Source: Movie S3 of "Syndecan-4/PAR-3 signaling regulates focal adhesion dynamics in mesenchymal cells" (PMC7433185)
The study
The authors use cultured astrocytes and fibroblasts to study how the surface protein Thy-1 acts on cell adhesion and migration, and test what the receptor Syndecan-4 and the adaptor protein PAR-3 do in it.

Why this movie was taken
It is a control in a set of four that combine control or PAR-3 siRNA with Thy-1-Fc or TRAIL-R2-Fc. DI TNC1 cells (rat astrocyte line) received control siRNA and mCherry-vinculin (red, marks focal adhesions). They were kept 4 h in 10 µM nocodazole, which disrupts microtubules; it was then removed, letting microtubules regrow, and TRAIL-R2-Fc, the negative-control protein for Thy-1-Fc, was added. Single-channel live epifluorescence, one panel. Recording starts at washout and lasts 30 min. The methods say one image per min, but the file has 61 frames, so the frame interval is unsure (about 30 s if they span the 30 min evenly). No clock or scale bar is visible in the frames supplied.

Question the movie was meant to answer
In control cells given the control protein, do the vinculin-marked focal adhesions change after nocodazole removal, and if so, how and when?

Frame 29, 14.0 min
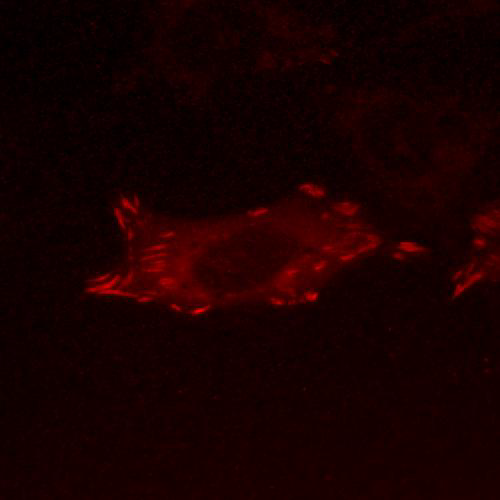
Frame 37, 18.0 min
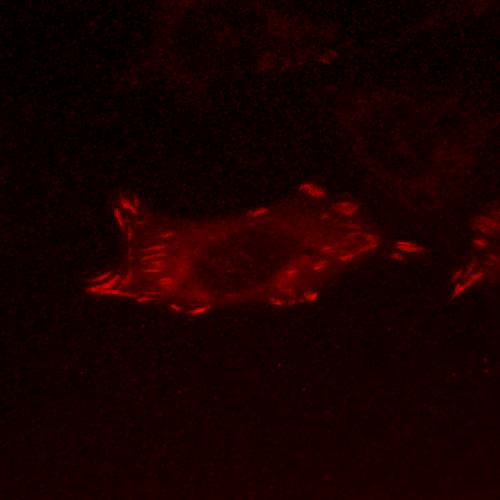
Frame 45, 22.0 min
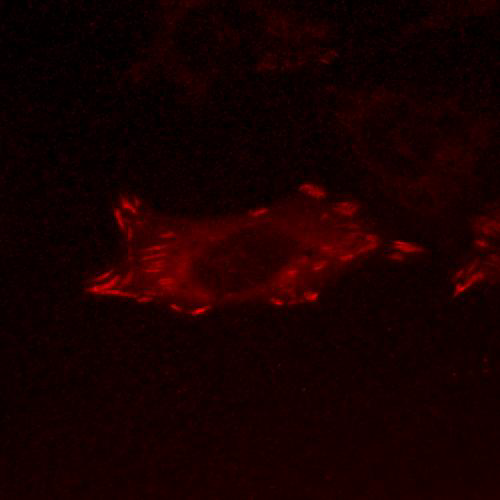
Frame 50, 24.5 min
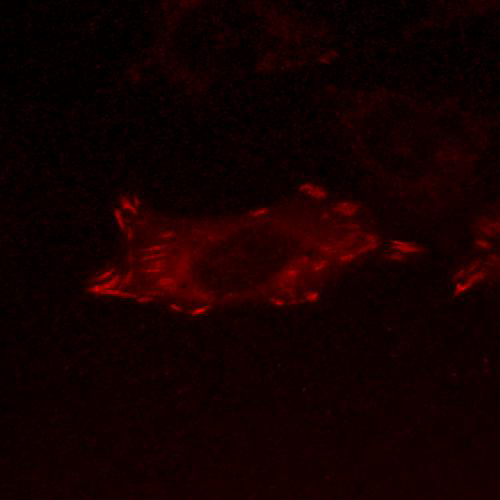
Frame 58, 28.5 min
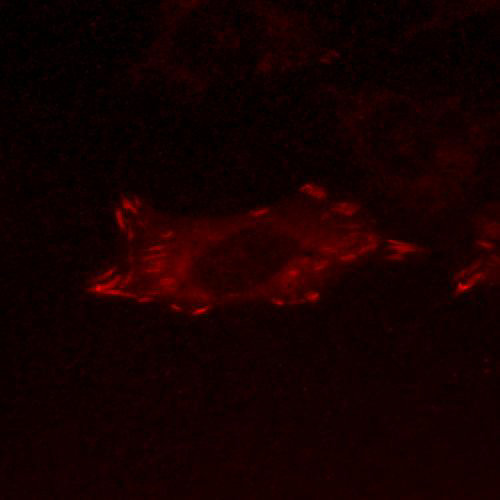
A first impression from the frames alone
Three distal adhesion sites in two cells shift vinculin from the outer end toward their own cell body. Seen: the extension's anchor gains signal on its body-facing side, vinculin gathers just behind the tip of the lower corner while the outermost tip weakens, and the neighbour's foremost adhesion does much the same. 'Inward' points in opposing directions at these sites, so stage drift cannot produce all three shifts. The notes treat the sites as differing from one another, but they may share one polarity: loss outside, gain inside. Established: adhesions can slide or treadmill inward under actomyosin pull, and in some cells microtubule targeting raises local contractility before disassembly. Inference: the control cell may be answering washout with a weak response limited to its distal sites, one that a count of adhesion number or area would miss. At this scale the inner gain looks clearer than the withdrawal of the outer end, so the notes' estimate of two-fifths of the anchor's length should be remeasured.

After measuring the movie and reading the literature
Outer cell anchors creep inward after drug removal
In one control astrocyte and its neighbour, three outlying attachment sites moved or faded toward their own cell bodies late in the half-hour after a microtubule-blocking drug was removed, strongly at one site and weakly at the other two, and without a test of what caused it.

The key test is missing. No cell was kept in nocodazole and neither microtubules nor myosin were labelled, so what makes these adhesions move cannot be settled here.

What is seen is narrower but real. Cells hold the surface through focal adhesions. At 3 of 3 named sites, in one control astrocyte and its neighbour, vinculin signal fell at the outer end and rose at the inner end late in the movie. The anchor of the narrow extension is the strong case: it moved 7-8 px toward its body, its summed signal barely changed, and dimming does not explain it. The other two are modest. Their fixed-window centroids moved about as much as the parallel row, and the corner tip, which first crept outward, has withdrawn from its mid-movie position but not, once dimming is allowed for, from its starting one. Opposed directions in the two cells exclude drift, and inner gain excludes bleaching. The reversals come at frames 24-37, about 12-18 min at 30 s per frame.

The 'distal only' idea is partly right. In the main cell the shift grows with distance (rank correlation 0.61, 31 adhesions), and 9 of the 10 farthest moved inward against 6 of 21 others. But the outer adhesions as a group show no radial shift (13-14 of 24 inward), and other adhesions of the neighbour move too, as if its edge were retracting.

One companion repeats an inward shift clearly. In the PAR-3-silenced TRAIL-R2-Fc cell 17 of 19 adhesions, or 19 of 21 with a second mask, moved inward early, but not late, the opposite timing to this movie. The PAR-3-silenced Thy-1-Fc cell leans inward (8-9 of 11 early); the control Thy-1-Fc cell shrinks as a whole and its adhesions could not be scored consistently.

Inferred: local retraction, with adhesions sliding or treadmilling under actomyosin pull. Regrowing microtubules, spontaneous retraction, leftover contractility, medium change and light all remain possible triggers.

The paper plots adhesion number, area and disassembly time, and I found no mention of movement. The nearest opened work shows inward sliding after microtubule contact in another cell line; a preprint describes sliding at retracting edges. What is left is a new cell type with an anchor that persists while moving: an ordinary case of a known behaviour, useful mainly as a caution that scores of number or area do not record movement.

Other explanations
1. Microtubule-triggered contractility (GEF-H1/Rho). For: published mechanism. Against: onset 12-18 min here but immediate in S4, and no marker. Untested; about 0.35 as the trigger.
2. Spontaneous retraction, contractility left from nocodazole, medium change or light. For: not specific to this movie; S4 and, less clearly, S2 shift inward, S1 shrinks. Untested; about 0.6 as the trigger.
3. Drift, focus or scaling: opposed directions and a row still to under 0.4 px argue against; about 0.03 for the anchor.
4. Dimming: cannot create inner gain. Rescaled late profiles stay inward of mid-movie at all sites, but at the corner not of frame 1. About 0.03 for the anchor, 0.15 for the corner's outer loss.
5. New vinculin behind a dying adhesion rather than movement: not separable here; about 0.3.

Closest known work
Nearest opened: PMC11217342 (passages): microtubule targeting and withdrawal at an adhesion gives GEF-H1-dependent myosin build-up, inward vinculin sliding and disassembly in about 10 min in HT1080 cells; nocodazole blocks it, washout restores it. Same: inward sliding of vinculin adhesions. Differs: light-driven KANK1, 2 h after washout, adhesions vanish. It cites Ezratty 2005 for disassembly after washout (not opened). PMC12642665 (passages, a check, preprint): treadmilling-like sliding of adhesions at retracting edges. Left as new: only the cell type, and that the anchor persists to the end of the recording while moving. Openings only: PMC4272306, PMC7841166, PMC7550751.

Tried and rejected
Drift and dimming as sole causes. Uniform inward shift of the main cell's adhesions: rejected, 20 of 37 inward, median 0.1 px, repeated 13-14 of 24. Mask bias in S4: rejected, masks drawn early or mid give the same early result. My earlier statement that all four recordings share inward pull at adhesion level is withdrawn; S1 is mask-dependent and S2 has 11 adhesions. Bead tracking as stand-alone proof rejected: tracks jump at crowded sites. The display jump at frames 19-21 precedes the main shift. The reader's 'two-fifths of the anchor's length' was not reproduced because compression affects the inner end. Checks were failed scripts.

